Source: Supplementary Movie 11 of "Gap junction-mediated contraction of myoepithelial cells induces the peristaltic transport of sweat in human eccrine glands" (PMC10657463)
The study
The authors isolate eccrine sweat glands from human skin, stain them alive and film the coiled part by confocal microscopy, to test how it responds to drugs that mimic or block nerve signals.

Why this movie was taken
It is one of three (9-11) comparing parts of the secretory duct after 10 mM pilocarpine, a cholinergic agonist. The gland is stained with CellMask Deep Red (cell membranes) and kept in Krebs-Ringer solution. Some parts look concertina-like, others thick-striped; which part this movie shows is not stated in the text available. Left, apparently the original image in grey; right, apparently the colour-overlay version: first time point green, later time point magenta, so overlap is white or grey and displacement shows as separate colours. The clock, read as min:s, runs from 01:14 to 51:48 over 42 frames, about 74 s apart. Pilocarpine was added 3 or 10 min into recordings; the exact moment here is not marked. No scale bar.

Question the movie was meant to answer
Does this part of the gland move or change shape after pilocarpine, and if so where and when?

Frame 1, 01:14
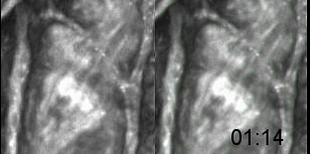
This is a living piece of the coiled secretory tube of a human eccrine sweat gland, probably still at rest. In this tube, secretory cells surround a narrow lumen and spindle-shaped myoepithelial cells wrap them from outside, just inside the basement membrane. In the body, cholinergic sympathetic nerves release acetylcholine onto muscarinic receptors. From other work, the resulting calcium rise drives chloride and fluid secretion in the secretory cells and makes the myoepithelial cells contract. Pilocarpine mimics that signal without nerves, so the test is whether this stretch of tube shortens, narrows or shifts.

CellMask outlines membranes, not cell types. The long, roughly parallel oblique bands across the tissue are probably myoepithelial cells or folds of the tube wall. The irregular, very bright patch is membrane-rich, perhaps tightly packed secretory cell surfaces or stained debris; stain alone cannot say. The slender strands flanking the coil could be capillaries or connective tissue, and would be useful for separating local contraction from drift of the whole piece.

At 01:14 the drug has probably not been added, given the 3 or 10 min protocols. The overlay shows no displacement, but an opening frame matched to itself must look this way, so it provides a baseline rather than proof of quiescence.

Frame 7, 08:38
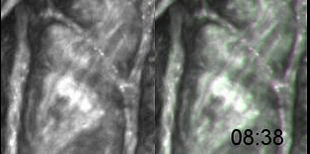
The tube wall holds its shape through these seven minutes, with no clear myoepithelial contraction. The oblique bands keep their length and spacing, and the membrane-rich patch stays close to the same distance from the folds around it.

What does change is small. From about 02:28 to 06:10 both flanking strands and the tube between them shift the same way by up to about 1% of the tube's width, which fits slow movement of the whole piece. By 08:38 the unbranched strand and the near wall have moved back, while the patch, the branch point and the branched strand stay offset toward them. The tube is therefore up to about 1% narrower. That could be a trace of contraction, but an atropine-blocked gland in the same study also deforms slowly by about 1% in under half an hour, so it cannot be called a response.

The wide-field and companion movies of this same gland show a neighbouring loop starting to shorten at about 06:10, by as much as 2.5% across it by 08:38. Pilocarpine is therefore probably already acting, which fits addition at 3 min better than at 10 min, and this stretch answers weakly or not at all so far.

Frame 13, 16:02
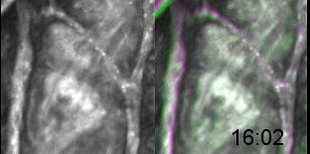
The tube and the tissue around it shift together between 09:52 and 11:06, and the tube still shows no clear contraction. In that step the unbranched strand, the near wall and the membrane-rich patch all move about 1% of the tube's width toward the branched strand, which itself moves back toward its starting position and crosses it by 16:02. The corner structure moves abruptly away from the coil, and the arching strand shifts outward more gently. After the step the unbranched strand keeps moving slowly toward the coil, ahead of the near wall.

Because neighbours move by different amounts and in different directions, uniform drift does not explain everything. The rest of the gland shifts in the same step in the wide-field movie. Its neighbouring loop was already shortening before 09:52 and reaches about 4% by 12:20, then holds. So the step at 10–11 min is probably not the start of the drug response. Contraction elsewhere pulling on shared attachments could cause it, and so could a mechanical disturbance such as adding solution.

This tube is narrowest at about 11:06, by roughly 1%, and regains most of that by 16:02. The oblique bands keep their spacing. The patch goes on dimming as the beaded strand sharpens, suggesting a slight focal shift rather than local squeezing.

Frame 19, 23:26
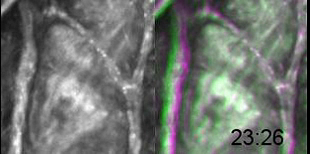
The tube and its flanking strands are moving slowly in one direction, with the unbranched strand leading and only slight deformation of the tube. The upper stretch of that strand moves about 4% of the tube's width toward the coil, faster after about 19:44, and its lower end about 2.6%, so it tilts. The thin line along the coil's near edge, probably the outer wall, moves about 2.4%, almost as much as the strand beside it. The membrane-rich patch moves about 1.5% and the branch point about 1%, so the interior is following rather than standing still.

The uneven movement narrows the tube by well under 1% and closes the gap beside the upper strand somewhat more. Slow one-sided shortening of myoepithelial cells, held by continued muscarinic stimulation, could contribute. So could pulling by tissue out of view, or relaxation of connective tissue that lets the strand lean on the coil. The strand moving further than the wall, and the wall further than the interior, makes an outside force at least as likely. No wave travels along the tube and nothing relaxes back, so there is no sign of peristalsis here, although 74 s sampling would miss brief contractions.

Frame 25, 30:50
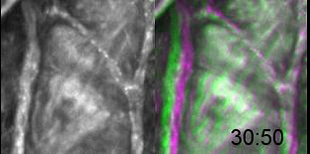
The coil keeps creeping in one direction rather than contracting rhythmically. The unbranched strand moves a further 3% or so of the tube's width toward the coil, with no sudden jump or recovery. Its lower part and the coil's near wall move by nearly the same amount as each other, so the gap between them barely changes.

The membrane-rich region moves about two-thirds as far as the upper strand, the branch point about half as far, and all of them also begin to slip toward the lower end of the field. Most of the motion is therefore shared by the whole piece, with a smaller uneven part on top that leaves the tube about 1% narrower than at the start. Slow deformation of that size also appears in an atropine-blocked gland, so it does not establish contraction.

Parallel streaks beside the membrane-rich patch become easier to resolve from about 24:40, then soften by 30:50. They could be myoepithelial cells or wall folds passing through focus, since their spacing does not clearly tighten. Sustained weak tone remains possible, but this stretch shows no contraction-relaxation cycle at this sampling.

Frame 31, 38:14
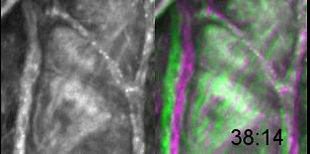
The piece of gland is now mostly being carried along as a unit, with little new deformation of the tube. The unbranched strand, the coil's near wall, the membrane-rich patch and the branch point all shift by similar amounts, about 1% of the tube's width sideways in the direction of the earlier creep and nearly 2% toward the lower end of the field. Contracting myoepithelial cells should instead bring parts of the tube closer together, but the gap between strand and wall and the distances inside the coil stay about the same.

In the wide-field movie of this gland, the lower loops move away from the upper ones, so the whole coil is spreading, by about 1.4% in each direction since the start. This stretch is probably being carried by that spreading, whose cause is unknown; settling or loosening of the explant would be enough. The neighbouring loop stays shortened by up to about 5%, so a contraction is still being held there while this stretch shows none.

The unbranched strand's larger offset from its starting position remains. The streaks beside the patch look a little crisper without moving together, probably a small focal change. Any response here is at most a held, weak tone, with no cycle of contraction and recovery at this sampling.

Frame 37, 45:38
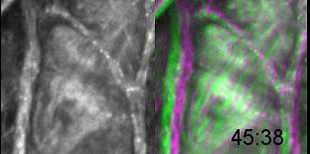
The near side of the tube has stopped moving toward the interior, but the far side still creeps outward, so the tube widens slightly instead of contracting. The unbranched strand's upper stretch eases back by about 1% of the tube's width and the near wall stays put, while the tip of the membrane-rich region and the branch point go about 1% further. The distance from the near wall to the branched strand grows by between 1 and 2%, which more than recovers the small earlier narrowing. Loss of a weak held tone could do this, but so could continued spreading of the gland, which needs no active force. The folds and the outline of the patch keep their form.

The tissue also shifts back toward the upper edge, mostly after 40:42. The corner structure moves outward, the arching strand and upper unbranched strand edge the same way, and the near wall, patch and branch point follow by smaller amounts. A movement so widely shared undoes part of the earlier slip toward the lower end and is not relaxation of the tube itself.

Most of the unbranched strand's displacement persists. No contraction-relaxation cycle appears.

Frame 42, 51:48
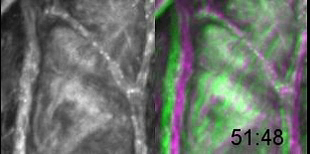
The tube ends the recording with no contraction, and the whole field slips slightly back toward the lower end. The arching strand, near wall, membrane-rich patch and branch point all share this small shift, which supports reading it and the previous one as movement of the piece. The folds and the unbranched strand keep their shapes.

Compared with the start, everything is displaced the same way: the upper unbranched strand by about 10% of the tube's width, the near wall by 8%, and the patch and branch point by about 6%. The far side beside the patch has moved at least as far as the near wall, so the tube is no narrower than at the start and perhaps 1–2% wider. Myoepithelial cells shortening around this stretch would be expected to draw its parts together. In the wide-field movie the vessels crossing the two ends of this loop have moved about 5% further apart, as the whole gland spreads by about 2%.

This part therefore moves slowly but shows no clear pilocarpine-driven contraction or peristalsis. The neighbouring loop of the same gland did shorten, so failed drug delivery or a dead preparation is an unlikely explanation overall, though local differences in access or health remain possible. Weak tone, or contractions briefer than 74 s, could also have been missed.

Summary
In an eccrine sweat gland, secretory cells release fluid into a narrow lumen, and myoepithelial cells around them can contract to move or support it. Acetylcholine normally drives both; pilocarpine mimics it. This stretch of gland showed no clear contraction. Up to 08:38 the tube held its shape, with offsets of about 1% of its width. Between 09:52 and 11:06 the tube and its surroundings stepped together, and then crept one way until about 38 min. The unbranched strand, probably a capillary, led throughout, with the near wall close behind and the interior moving least. The tube was never more than about 1% narrower than at the start, and ended no narrower, perhaps 1–2% wider. The wide-field movie of the same gland shows why much of this is not local: the whole coil spreads by about 2% over the recording, carrying this stretch with it. A neighbouring loop, filmed in the companion movie, shortens by about 3–5% from about 06:10 to 12:20 and largely holds it, so cells there responded while this stretch stayed nearly passive.

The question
The movie answers this largely in the negative. This part of the gland moves, slowly and in one direction, mainly from about 10–11 min to about 38 min; compare 01:14, 16:02, 30:50 and 51:48. It shows no clear narrowing, rhythmic contraction or travelling wave. The addition time is unmarked, but the neighbouring loop was shortening before 10 min, which fits addition at 3 min better. The step at 10–11 min is then unlikely to mark the start of the response. Glands filmed without drug or after atropine in the same study, with a different stain, also deform slowly by about 0.5–1% in 28 min, so changes of that size here cannot be credited to pilocarpine. Weak held tone or contractions briefer than the 74 s interval could be missed. Whether this part is called concertina-like or thick-striped remains unclear.

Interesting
1. One loop shortens and holds while this one, in the same bath, does not. Myoepithelial cells run lengthwise along the secretory tube (PMC5479532), so differences in their number, coupling, health or drug access could matter. I am confident of the contrast, not the cause; calcium imaging of both loops with a gap-junction blocker would test it.

2. The membrane-rich patch dims gradually by about a fifth, more than the flanking strand, and the dark area beside it looks larger after about 42 min. The patch was partly saturated early on. Bleaching and focus change are most likely, but redistribution of secretory cell membrane or opening of a luminal space is possible. Confidence is low; z-stacks with a luminal tracer and a second membrane dye would separate these.

3. A beaded strand crosses the coil to the branch point, sharpening from about 10 min onward. In the wide view it joins the branching network around the loops, so a fine capillary is likely; a nerve fibre with varicosities remains possible, since nerve fibres wrap secretory tubules (PMC5479532). Staining for nerve (PGP9.5, VAChT) and endothelium (CD31) would settle it.

